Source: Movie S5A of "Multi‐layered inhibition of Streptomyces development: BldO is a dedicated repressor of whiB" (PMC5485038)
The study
The authors examine a gene, bldO, in the filamentous bacterium Streptomyces venezuelae, using mutants, time-lapse microscopy and a fluorescent promoter reporter to ask what it does in the life cycle and when and where it is expressed.

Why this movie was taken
It is a control for the promoter reporter. Wild-type bacteria carry the empty vector, with the ypet fluorescent protein gene but no promoter. Spores were loaded into a microfluidic plate at 30°C under flowing nutrient broth and left about 2 h before imaging. This is the single-panel transmitted-light (DIC) channel, in grey, showing cell shape only; fluorescence is in a companion movie. 100x objective, one image per hour, 5 frames per second; clock at bottom left (hours:minutes), 00:00 to 21:00. No scale bar is visible.

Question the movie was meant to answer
How do the control bacteria grow and change in form over time, and where in the field?

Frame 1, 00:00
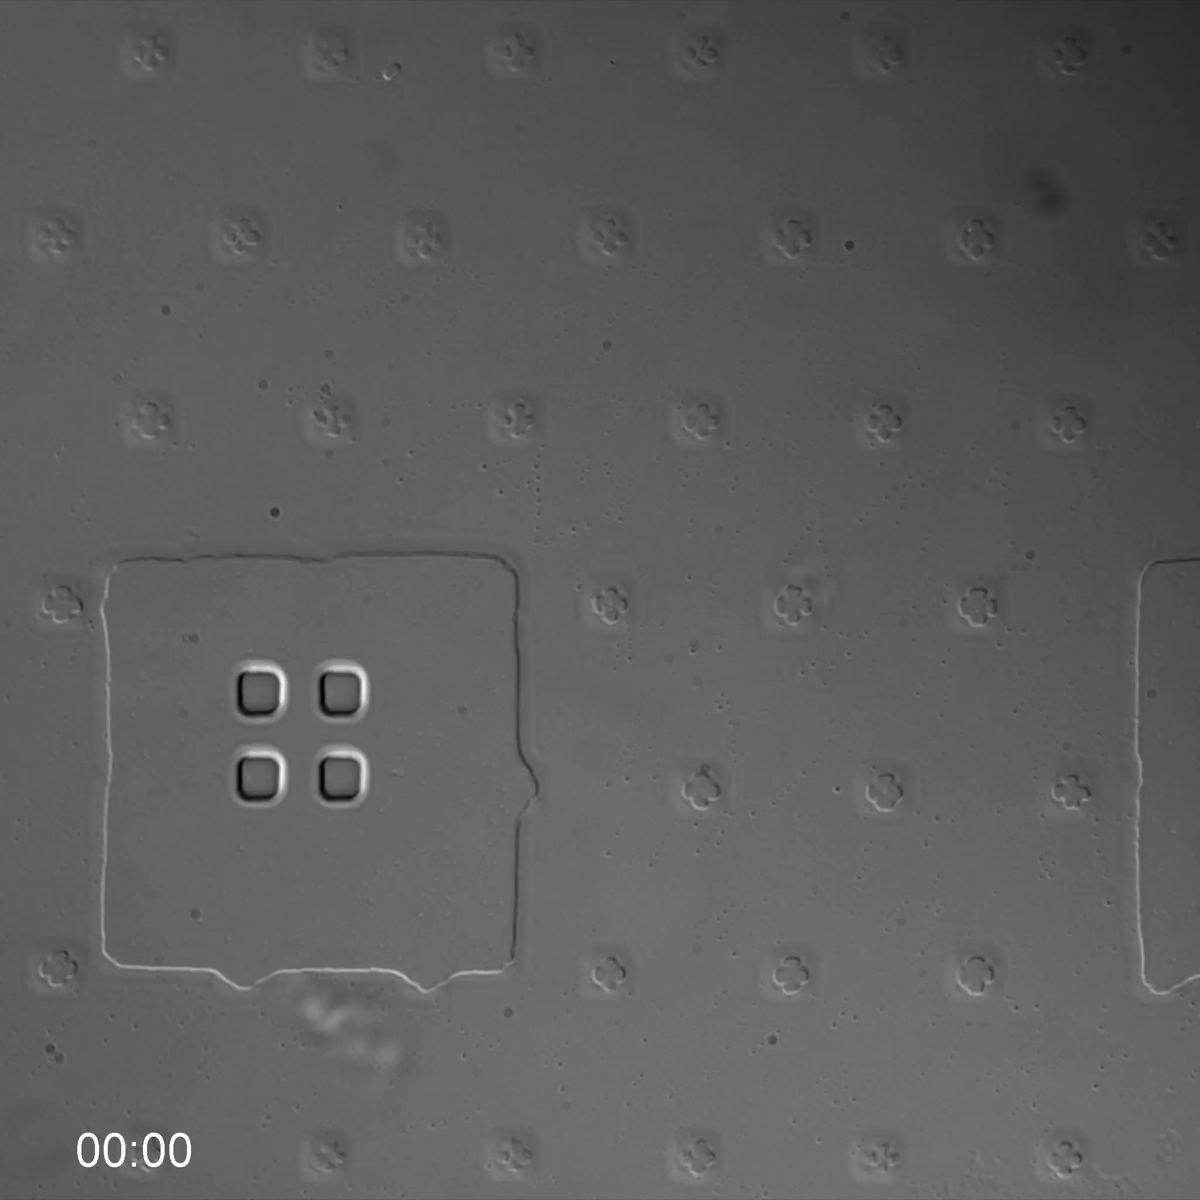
Streptomyces venezuelae is a filamentous bacterium that begins and ends its life cycle as a spore. In other work, a spore supplied with nutrients and water rehydrates, swells, resumes metabolism and pushes out one or more germ tubes. These elongate at their tips, where DivIVA directs new wall synthesis, and they branch into a mycelium with only occasional cross-walls. Later, the Bld and Whi regulators control the switch to sporulating hyphae, in which FtsZ ladders divide long filaments into chains of spores; this species can do so even in liquid. The strain here is wild type carrying ypet without a promoter, so it should develop normally, and its companion fluorescence channel sets the background for judging the bldO reporter. This DIC channel supplies the growth stage.

At the start one convincing spore is present, an oval body about twice as long as wide beside a post in the top row, without a germ tube. Its elongated shape suggests that two hours in broth have already begun to enlarge it, though its dormant size was not recorded. The tiny dots scattered between the posts are several times smaller, often lie in straight rows, and are more likely chamber texture or debris than spores. The field therefore starts with very few founders, perhaps one, which leaves room to follow a single colony.

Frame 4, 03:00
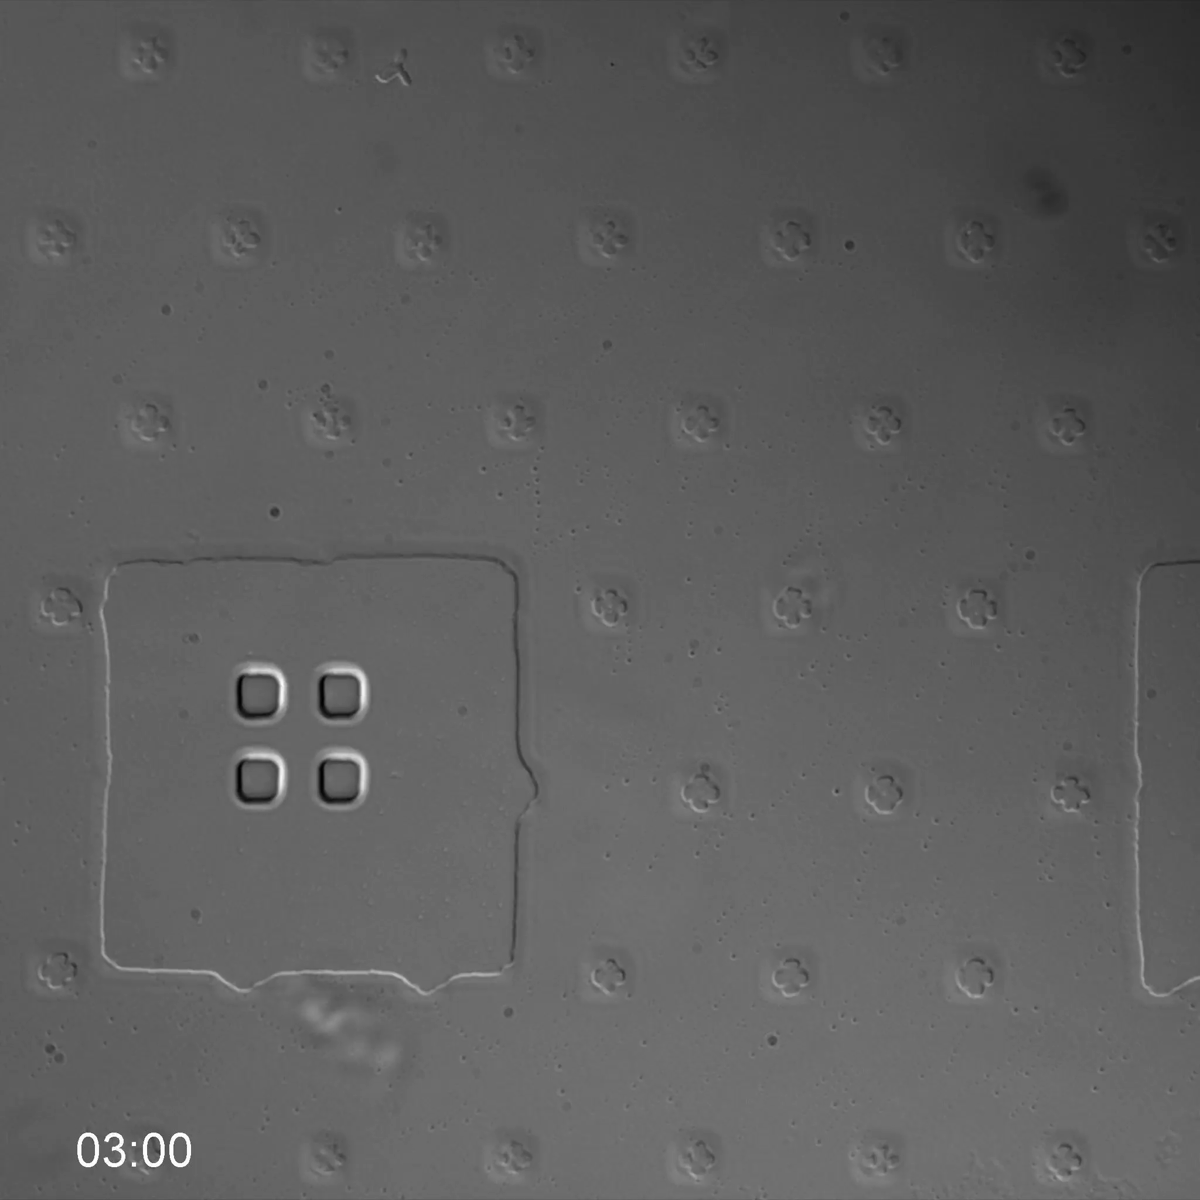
A spore has germinated and begun polarized growth, the first clear development in this field. The oval body beside a post in the top row enlarged first: over two hours it became about 15-20% longer and wider, roughly 40% larger in outline, while staying a smooth oval. By 03:00 it had become a small forked cell, with two short arms leaving the same end in different directions. The arms could be two germ tubes from one spore, or outgrowths from two touching spores; DIC cannot separate these. In other work, Streptomyces spores take up water and swell before the tube emerges (PMC5693915), and DivIVA at the emergence site directs wall synthesis so that the tube lengthens from its tip. The same sequence is visible here: enlargement all round, then growth confined to a few points.

The many tiny dots have neither swollen nor sprouted, which supports reading them as debris or chamber texture, so few founders may seed this field.

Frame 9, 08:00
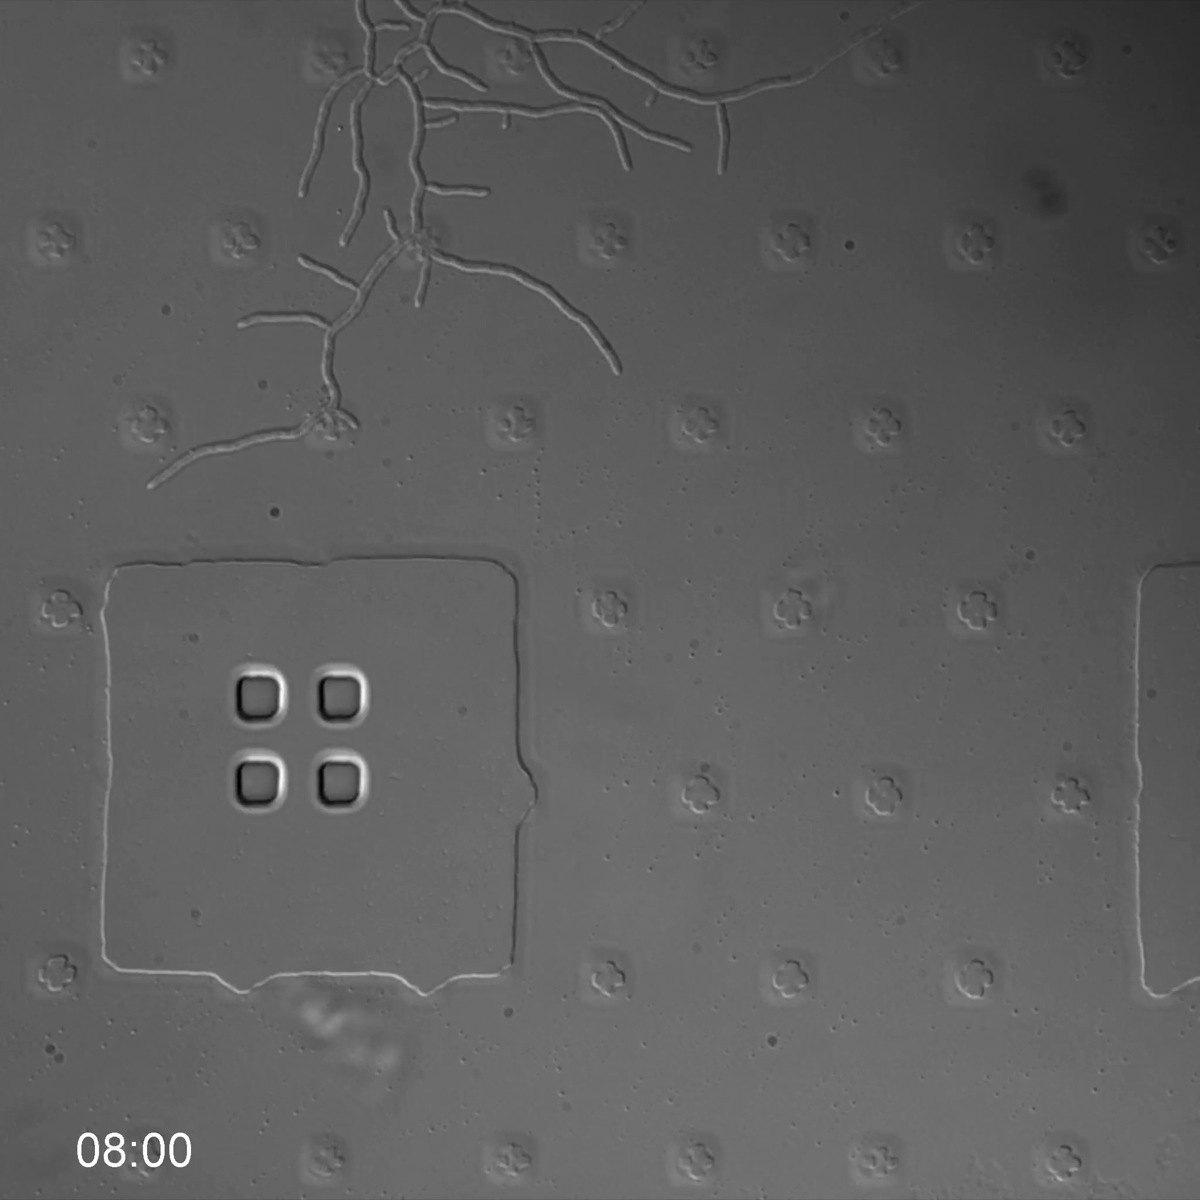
The germinated spore has become a vegetative mycelium, spreading by tip extension while branching multiplies its growing tips. By 04:00 two main arms led in opposite directions, and by 05:00 one had reached the next row of posts. By 05:00 a third outgrowth had emerged from the spore's other end, so the founder makes growth sites at both ends; an hour later it had left the field at the top. The first side branches appeared at 06:00, one on each main arm and well behind the tips. The one on the lower arm then kept its place along the parent while the ends advanced, as expected if the older wall no longer lengthens. In other work, DivIVA foci left behind by the tip seed such branches. With each branch adding a tip, visible hyphal length roughly doubled every hour from 05:00 to 08:00.

Hyphae thread past posts and often turn or branch there; contact may deflect or briefly stall a tip, though branches also arise on free stretches. The hyphae that cross the upper edge by 07:00 trace back to the founder, but a second one just outside the field cannot be excluded. The tiny dots still have not grown. The hyphae remain long and smooth, with no spore chains.

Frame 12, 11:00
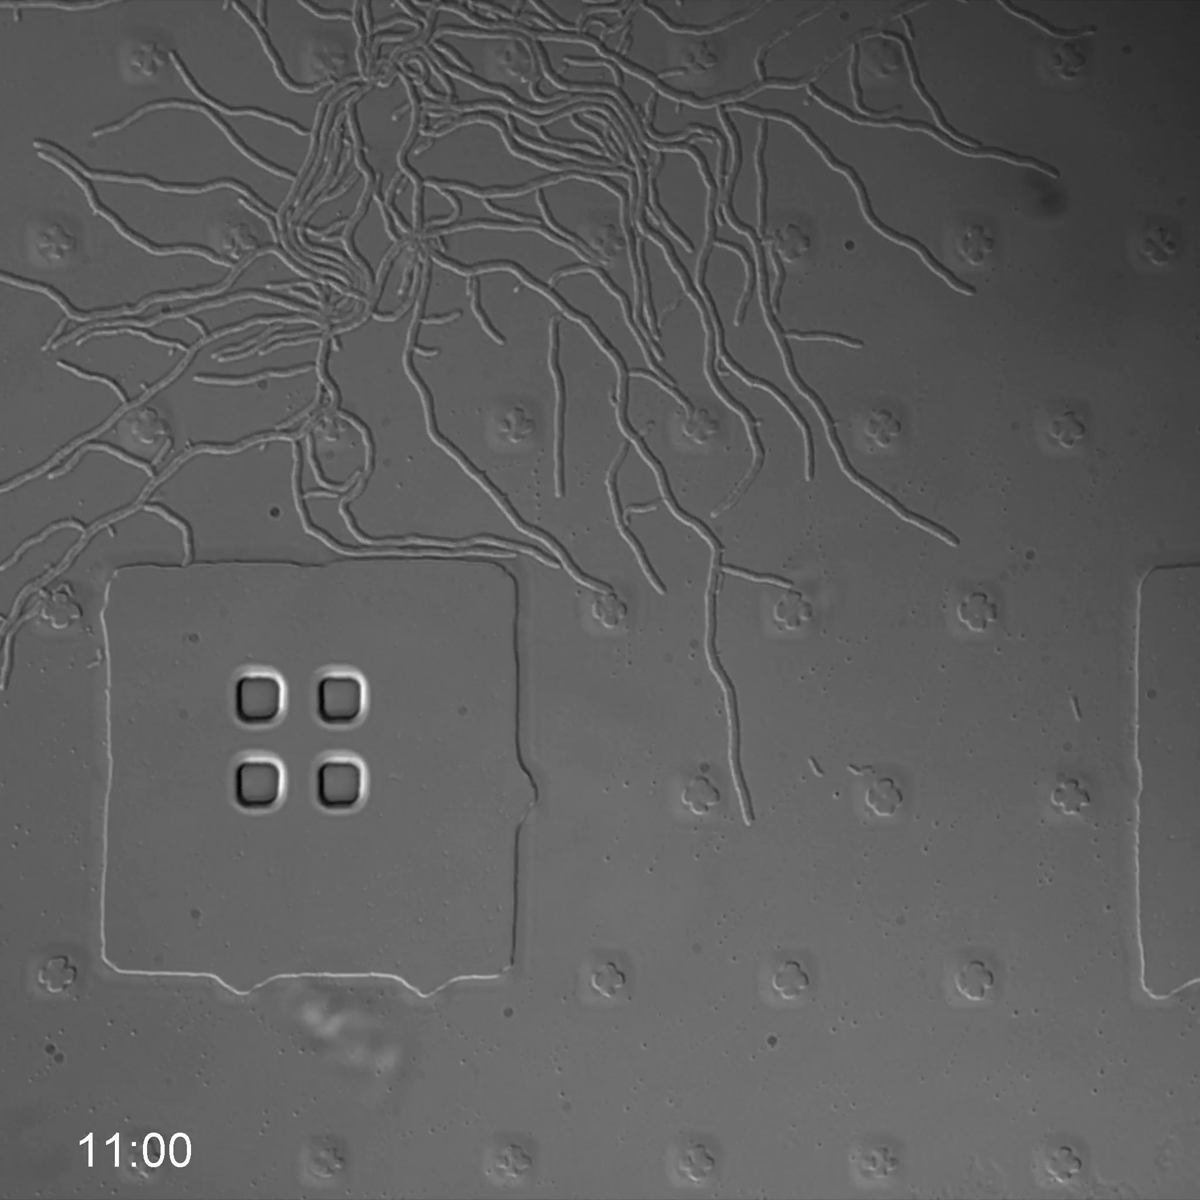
The mycelium is still in vegetative growth, and it gains most of its length by adding tips rather than by speeding them up. The leading hypha from the second-row post advanced by a similar distance each hour, while new side branches appeared behind its tip and the colony filled in densely. Near the origin, hyphae now run side by side in curved bundles; later tips probably follow older hyphae because the shallow ceiling keeps them nearly in one plane.

The walls steer growth too. Two hyphae from a third-row post grew down to the large block by 10:00, then turned and followed its edge to the corner, as if tip growth continues while contact redirects it.

A separate filament appeared by 10:00 and lengthened only at its lower end, so it may be a broken hyphal fragment or a branch whose attachment is out of focus. The few short rods in open space are unidentified. No spore chains are visible.

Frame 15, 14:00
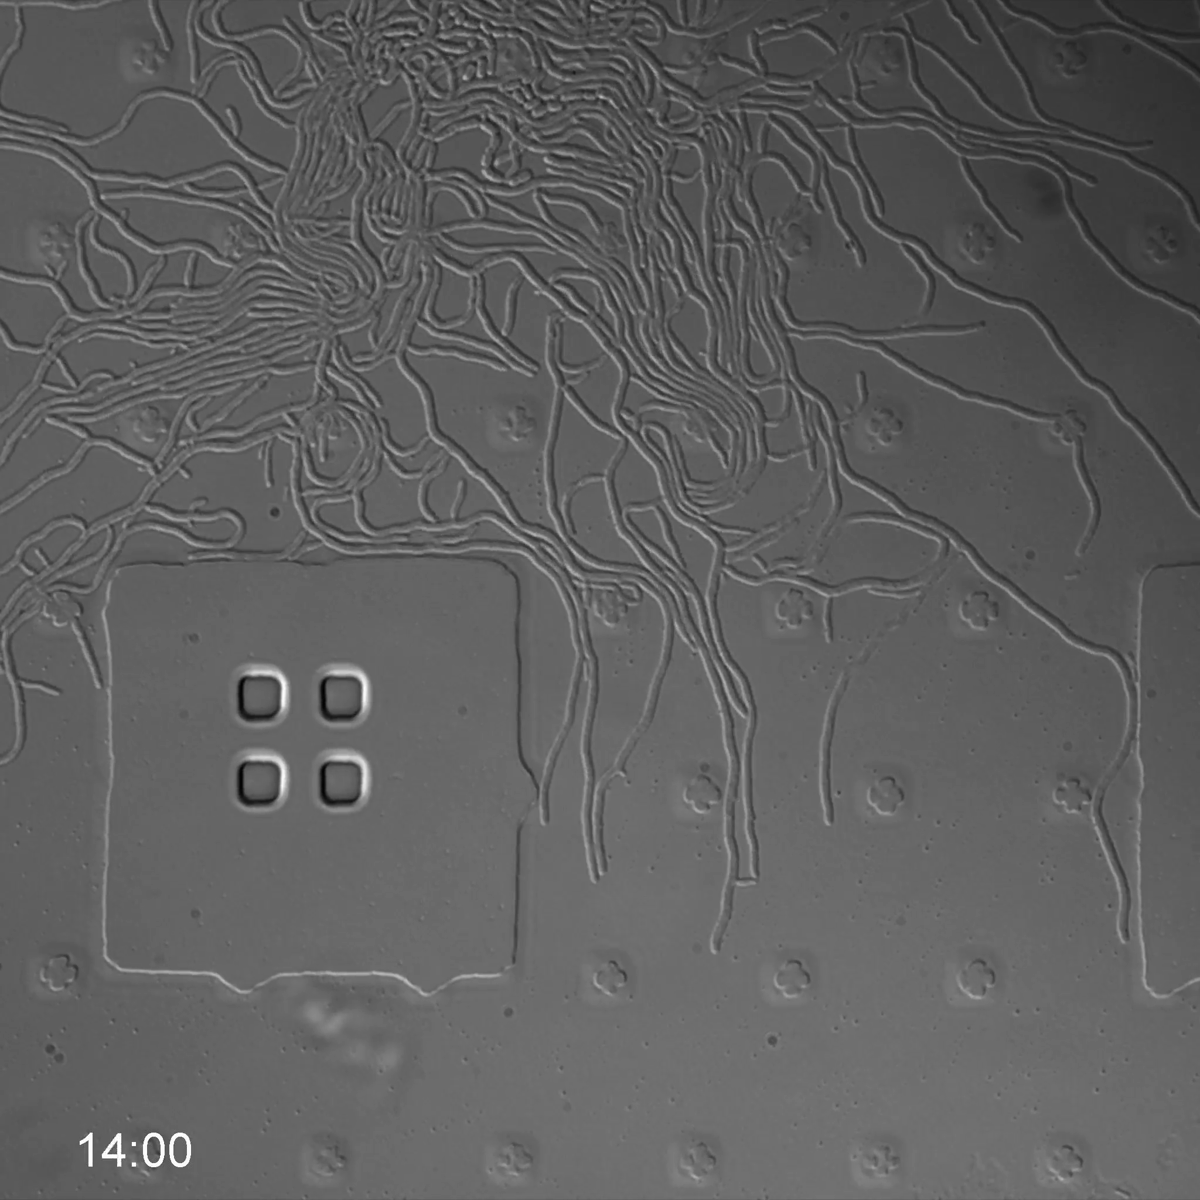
Sporulation has begun in the oldest part of the colony while the rest of the mycelium is still expanding. Near a top-row post just beside the founder, a hypha that was smooth at 12:00 was folded and notched at regular intervals by 13:00, and by 14:00 it was a row of short, separate compartments. Similar beads now appear in several neighbouring hyphae there, and another has bent into a loop with the first constrictions. Buckling alone would fold a hypha without dividing it, so this is most likely sporulation septation. In other work, a ladder of FtsZ rings divides such a hypha nearly at once.

Farther out, the tips behave as individuals. The former leading hypha slowed, then stopped by 12:00, and a neighbour growing alongside has passed its blunt end, where a short branch of that neighbour now touches it. Meanwhile, the hypha heading for the right-hand block kept advancing, bent along the wall and continued. Nutrient exhaustion across the field is therefore unlikely to explain the arrest; tip damage or loss of its growth machinery is possible.

Behind the front, branches fill gaps and pack into parallel bundles, with new hyphae winding around a third-row post. The isolated filament is alive: its lower end joined a bundle and side branches appeared by 13:00, while its upper end stayed put, consistent with retained polarity. The short rods left their places by 12:00, when one lay against a lower post, and none remained by 13:00, so they were probably loose material carried by flow.

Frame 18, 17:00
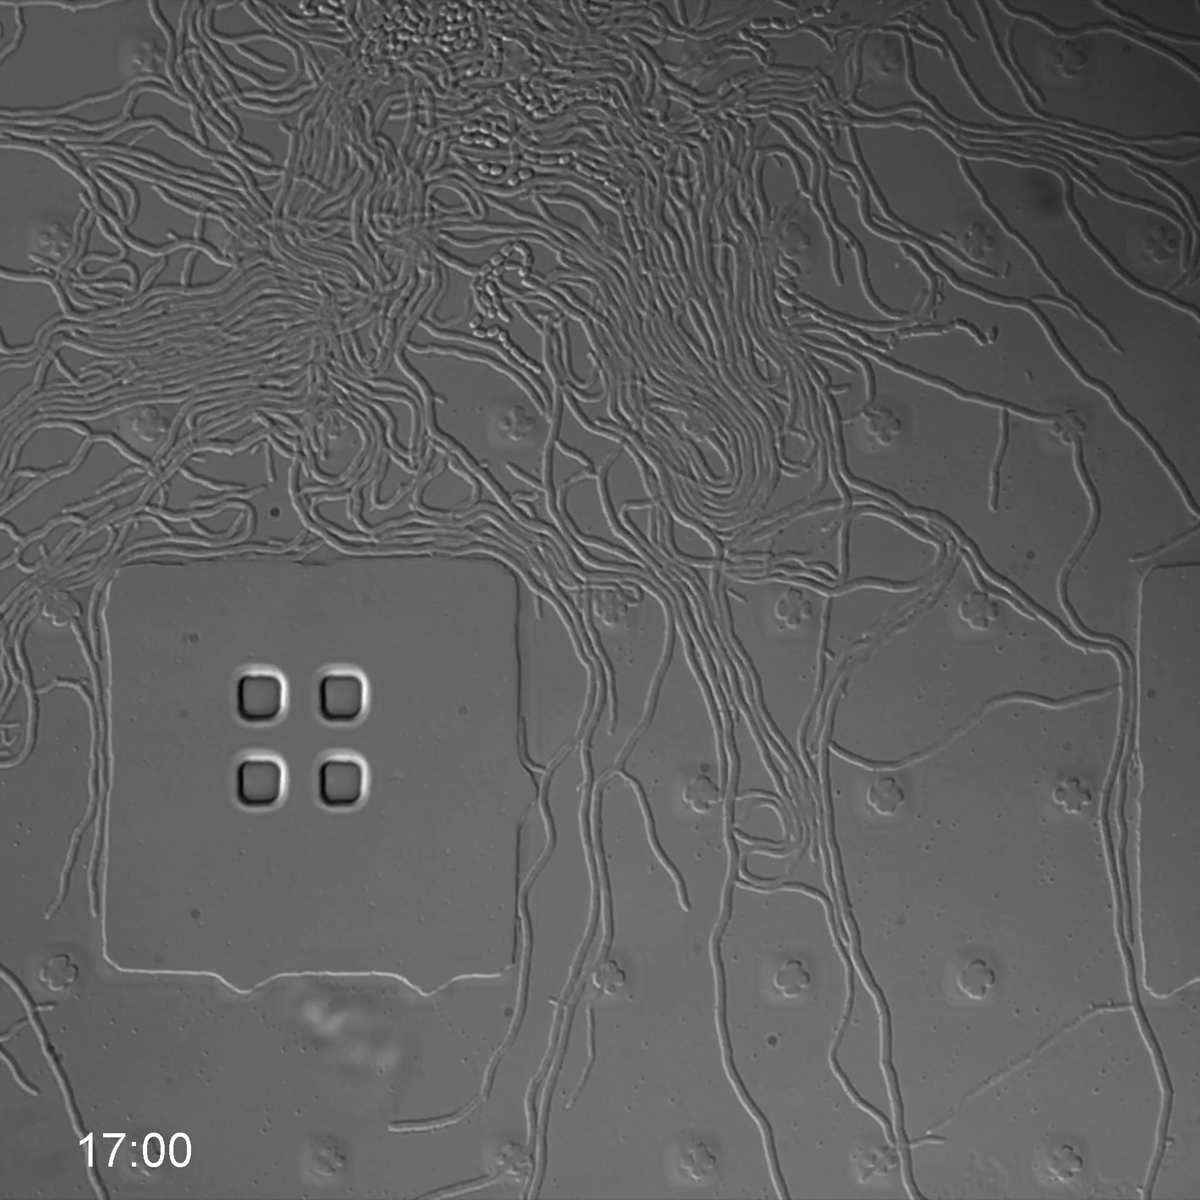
Sporulation now spreads through the older core while the front keeps growing. The chains near the origin multiplied at 15:00 and became clusters of rounded, spore-sized compartments by 17:00. A hypha just below them, smooth at 14:00, showed its first constrictions at 15:00 and was a chain by 16:00, so an hour or two is enough to turn a filament into separate compartments. In other work, WhiA and WhiB jointly turn on cell-division genes and are needed to halt tip growth (PMC4850268), and FtsZ ladders place nearly synchronous septa before the compartments round up.

Commitment is made hypha by hypha. A right-hand branch gained little length after 14:00 and none after 15:00, then became beaded and curled by 17:00, while smooth neighbours kept extending. In other work on this species, FtsZ rings become clear as tip extension stops, and spores separate about 2.5 hours later (PMC4852455); the branch follows a similar course. Local depletion or accumulated signals in the crowded core probably favour the switch, along with hyphal age.

At the front, smooth tips pass beyond the lower posts and new branches cross open space. The cross-link at the former leader's end is a branch of its neighbour: its base stays on that neighbour while its free end lengthened to the next hypha by 15:00. It is therefore no sign that the former leader resumed growth.

